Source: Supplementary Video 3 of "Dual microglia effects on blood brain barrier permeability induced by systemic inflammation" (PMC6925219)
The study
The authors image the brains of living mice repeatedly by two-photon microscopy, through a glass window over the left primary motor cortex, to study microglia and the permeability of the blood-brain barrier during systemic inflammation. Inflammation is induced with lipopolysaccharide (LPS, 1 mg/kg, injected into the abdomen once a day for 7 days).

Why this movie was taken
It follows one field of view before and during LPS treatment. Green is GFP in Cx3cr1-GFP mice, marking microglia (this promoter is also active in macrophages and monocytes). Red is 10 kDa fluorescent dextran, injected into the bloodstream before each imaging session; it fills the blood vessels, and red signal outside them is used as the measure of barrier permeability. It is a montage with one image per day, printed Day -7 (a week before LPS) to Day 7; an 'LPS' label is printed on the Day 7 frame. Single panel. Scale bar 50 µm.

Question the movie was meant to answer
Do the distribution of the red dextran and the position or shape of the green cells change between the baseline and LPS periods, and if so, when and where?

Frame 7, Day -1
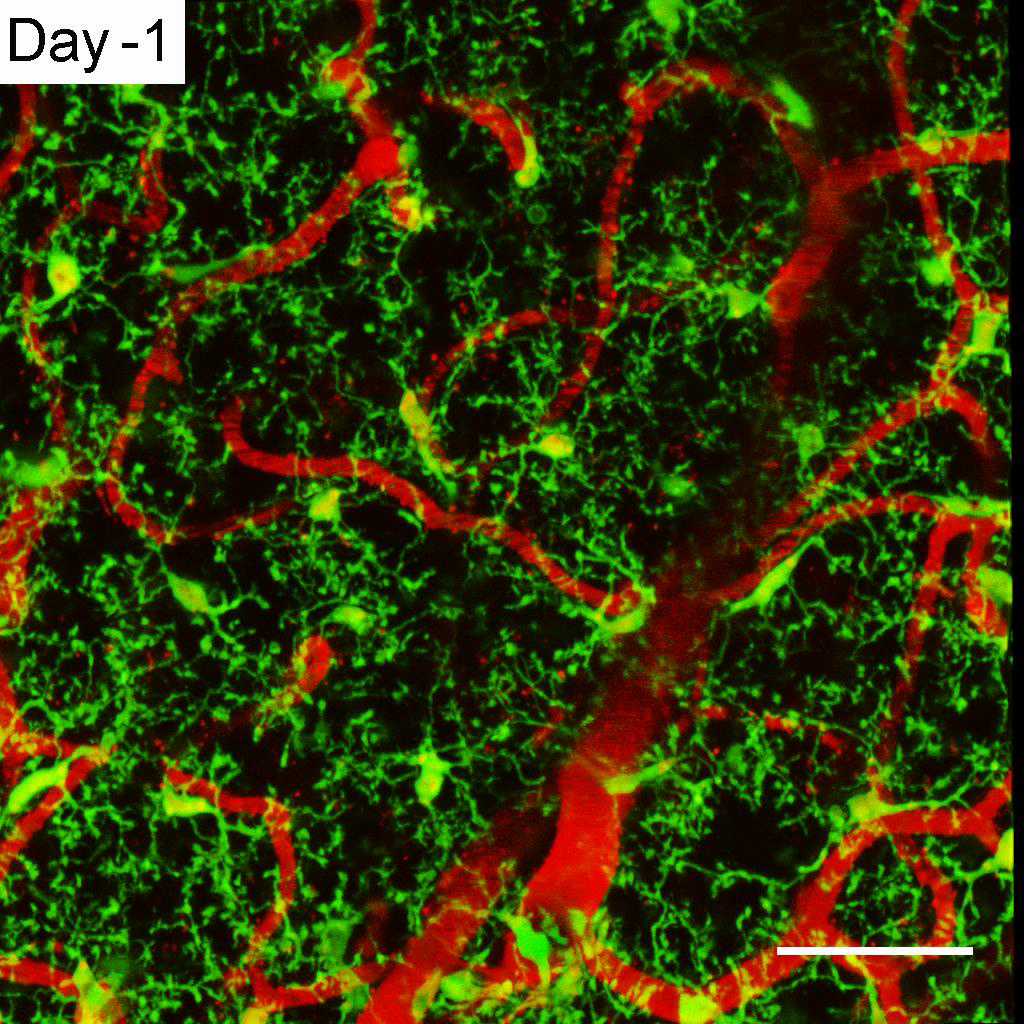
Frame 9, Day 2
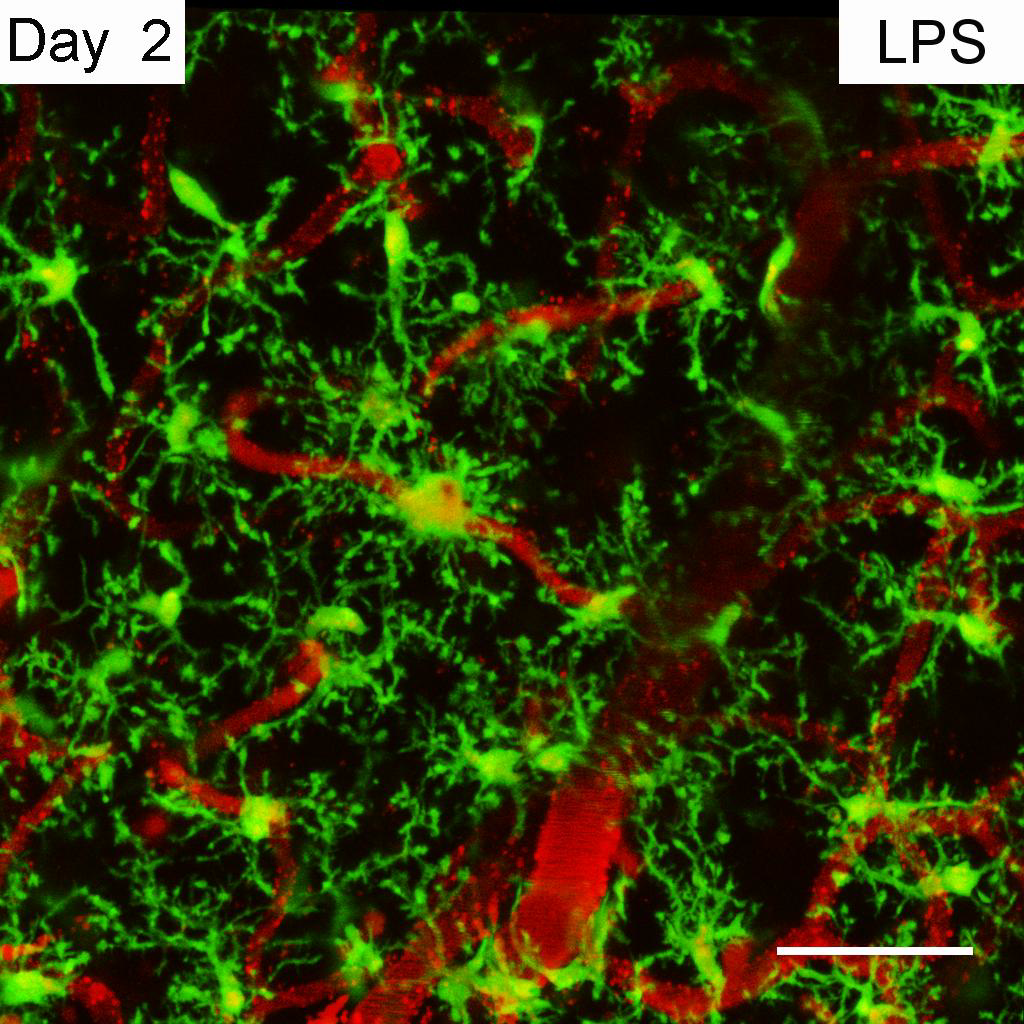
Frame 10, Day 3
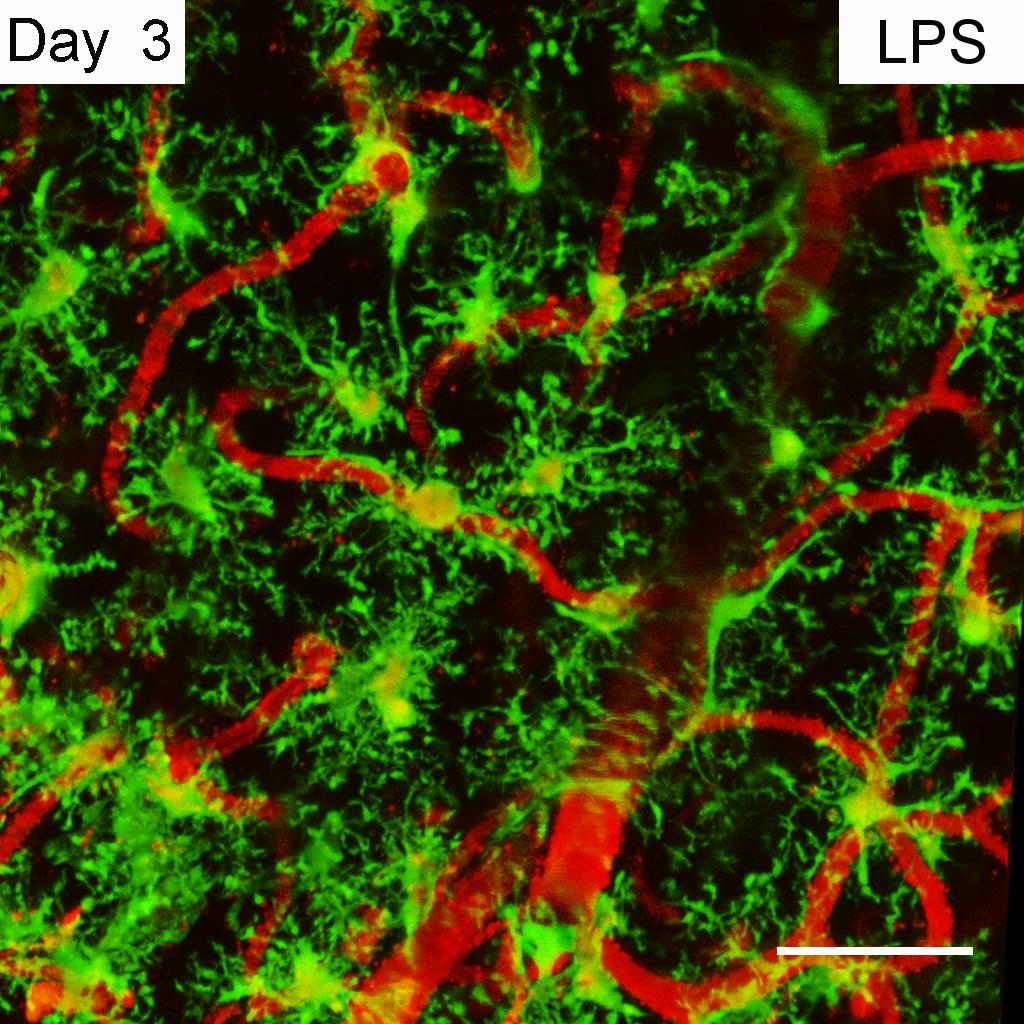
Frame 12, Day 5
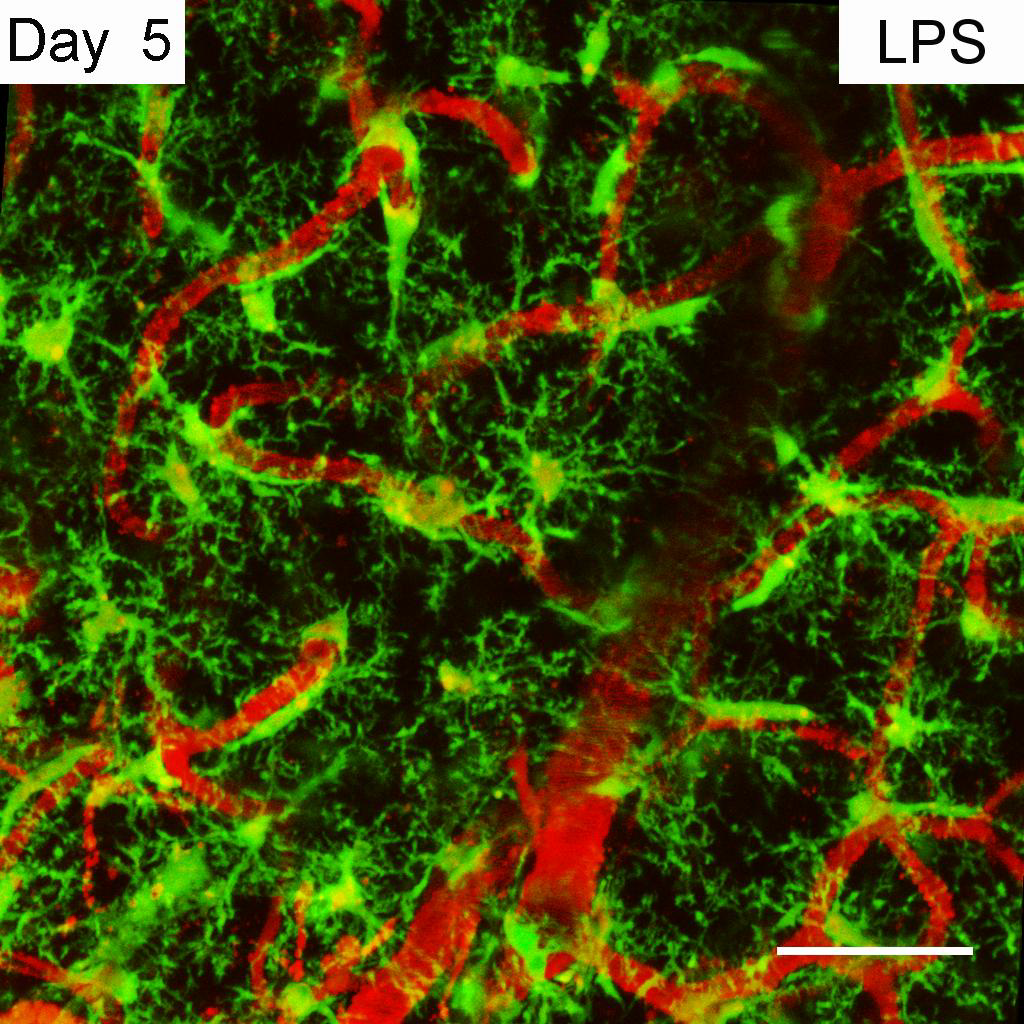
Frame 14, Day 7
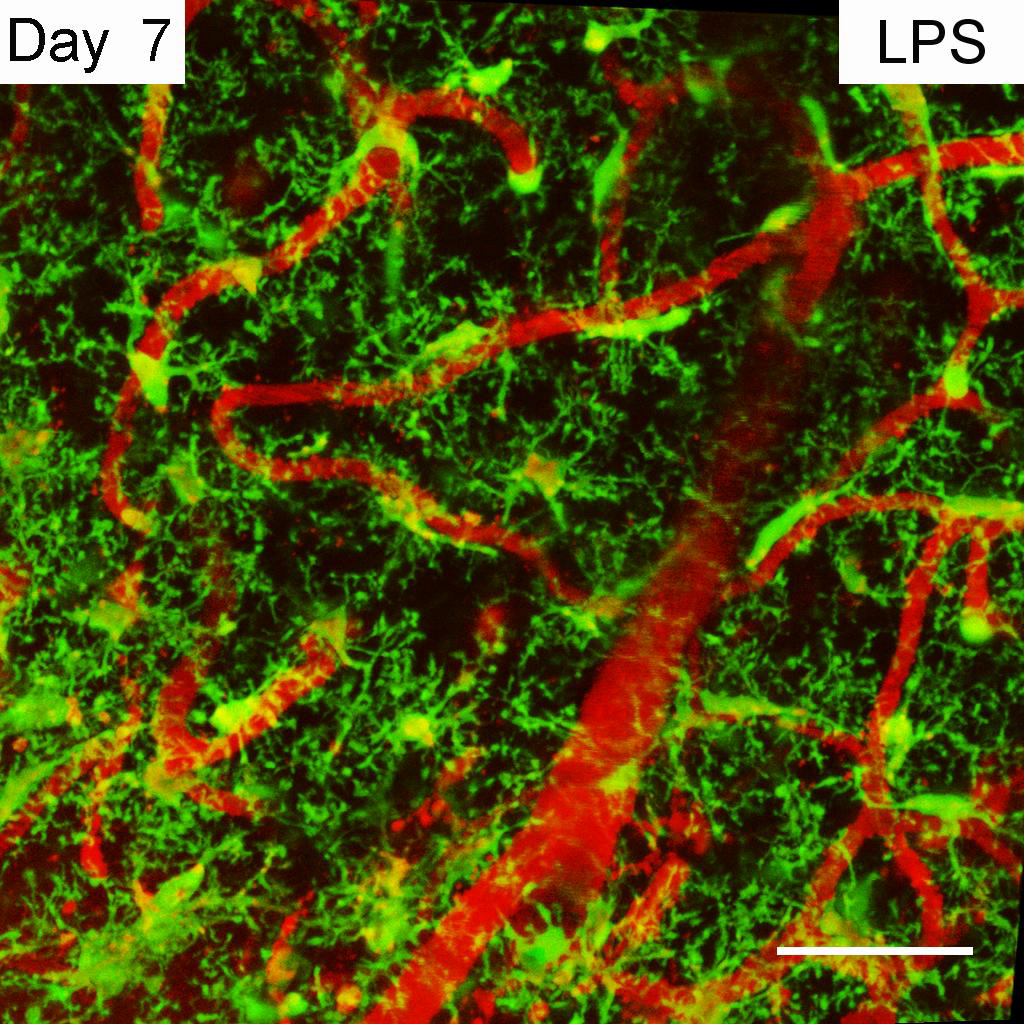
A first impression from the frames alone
Microglia regain fine arbors while staying on the vessel wall. Frames show sparse, thick processes on Day 2 and swollen, bushy cells on Days 3-4. Dense fine arbors return by Days 6-7, when the most cell bodies lie flattened along capillaries. From other work, fine branching usually indicates surveillance and swelling indicates reactivity, so one would expect cells to leave the vessels as their shape recovers. Inference: soma position and process shape are controlled separately. Repeated LPS may induce tolerance of the shape programme while adhesion or chemotaxis to endothelium persists. A second population that branches normally around the vessel-bound cells is also possible.

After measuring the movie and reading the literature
Brain immune-cell branch mesh partly refills during LPS
In one of two movies of mice given LPS daily for a week, the mesh of fine microglial branches thins on Day 2 and partly refills by Days 6-7, but branches that can be traced back to vessel-bound cells do not recover, so the idea that those same cells regain their fine shape is not supported.

The claim needs the same vessel-bound cells traced through depth-matched stacks. Only projections exist, so that test cannot be run. The closest substitute, branch length connected to each vessel-overlapping cell body, came out against it: the median is 240 px on Day 2 (13 cell bodies) and 132 px on Day 7 (27), highest when recovery should not have begun. It connects only 10-37% of all branches, so it is weak evidence, but it agrees with the paper's own tracing, where processes shorten from Day 3 through Day 7 (Fig. 3c), and with rising CD68 (Fig. 5e).

What is seen is a change in the whole mesh. Thin-branch density reaches 22.9 on Day 2, the lowest of 40 images across three movies, and 33.7 on Day 7. In the upper field it goes from 21.8 to 30.3, and gamma, histogram matching and red subtraction do not remove this. A stricter contrast measure does not single out Day 2: it gives 12.0, against 9.2 on Day -7, 10.7 on Day 4 and 15.5 on Day 7. The refill is clear in 1 of 2 LPS movies, small and mostly within baseline in the other, and absent in the 1 saline movie.

Cell bodies look long and flat on several capillaries on Days 5-7. Measured elongation exceeds baseline only on Day 5, and the vessel fraction on Day 7 (27 of 42) barely exceeds baseline (52-61%); in Movie 1 it falls back on Day 7. My masks overcall contact, and the paper's measure shows a clear, lasting rise (Fig. 2b). Visible capillaries and green brightness change between days, so a depth or brightness effect remains a strong rival.

Cause and mechanism are untested here. Separability of position and shape is already shown pharmacologically in the paper: minocycline preserves process length at Day 7 without altering vessel association (Fig. 7), and one LPS dose keeps microglia on vessels for a week (Supp. Fig. 4). Tolerance is unnecessary, because shape partly recovers within a week after transient LPS (PMC3138393; compare PMC10217139), and ramified microglia normally sit on capillaries (PMC8421455).

I conclude that a partial mesh refill is likely in this one mouse, that recovery of the vessel-bound cells is not supported, and that what remains new is small: a refill during continued dosing.

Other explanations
1. Depth, brightness or projection change makes Day 2 look sparse and Days 6-7 dense: about 40%. For: capillaries enter and leave the projection, green midtones double, strict ridge values at Day -7 and Day 4 are as low as Day 2. Against: Day 2 processes look thick, 6-px autocorrelation is 0.37 against 0.28-0.33 at baseline, and gamma or histogram matching leaves the dip.
2. Vessel-bound cells stay simplified and the fine arbors belong to other cells: about 50% as the source of the refill; compatible with the best explanation. For: attached branch length of vessel somata falls from 240 to 132 px, a branched non-vessel cell lies in the central mesh, and Fig. 3a shows vessel-associated cells with fewer processes. Against: attached length of non-vessel somata does not clearly rise either (78 px on Day 2, 91 on Day 6, 83 on Day 7), and most skeleton (75% on Day 7) has no assigned owner.
3. Tolerance of the shape programme to repeated LPS: about 10%, untested. For: repeated-LPS tolerance exists (PMC11414187). Against: shape partly recovers within a week after transient LPS too (PMC3138393); in the paper reactivity markers keep rising (Fig. 5e).
4. Infiltrating macrophages: under 5%. Against: TMEM119 and SALL1 data.
5. Dextran bleed-through as false texture: under 5%. Against: red subtraction keeps the rise. The parallel comb on Day 7 looks like scan distortion and was not read as branches.

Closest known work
NEAREST: PMC3138393, Kondo 2011 (opened; abstract and passages): microglial shape changes two days after transient LPS, partially recovered within one week. Same shape time course; vessel position not in the passages read. Left as new here: only that the field mesh partly refills while LPS is still given daily, in 1 of 2 LPS movies.
PMC10217139 (opened): Cx3cr1-EGFP two-photon; less ramified and more vessel contact at 4 days after LPS, relative restoration of ramified form at 8 days with contact lower but still raised. Same partial recovery; contact falls too, and dosing had stopped.
PMC6925219 (opened): the source; same persistent contact, opposite result for single-cell process length.
PMC8421455 (opened): in healthy cortex about a third of microglia are ramified cells with the soma on a capillary, so vessel position and fine branches are not in conflict.
PMC11414187 (opened): repeated LPS, ramified proportion mostly constant, shift from ameboid to hypertrophic; no vessel tracking in the passages read.

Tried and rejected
First soma segmentation (Otsu) broke processes and haze into 52-156 objects and was dropped. The second merges bushy cells and includes pieces of process; its baseline vessel fraction of 52-61% against the paper's 20-30% shows that it overcalls contact. First ridge script crashed, rerun in a check. Display scaling, red bleed-through and lower-left haze did not remove the refill. Attached-branch analysis added: against same-cell recovery, but connects only 10-37% of branches. Ring density had seemed to favour recovery around vessel cells; it counts neighbours' branches and is not evidence for it. Depth and single-cell 3D tracing not testable.

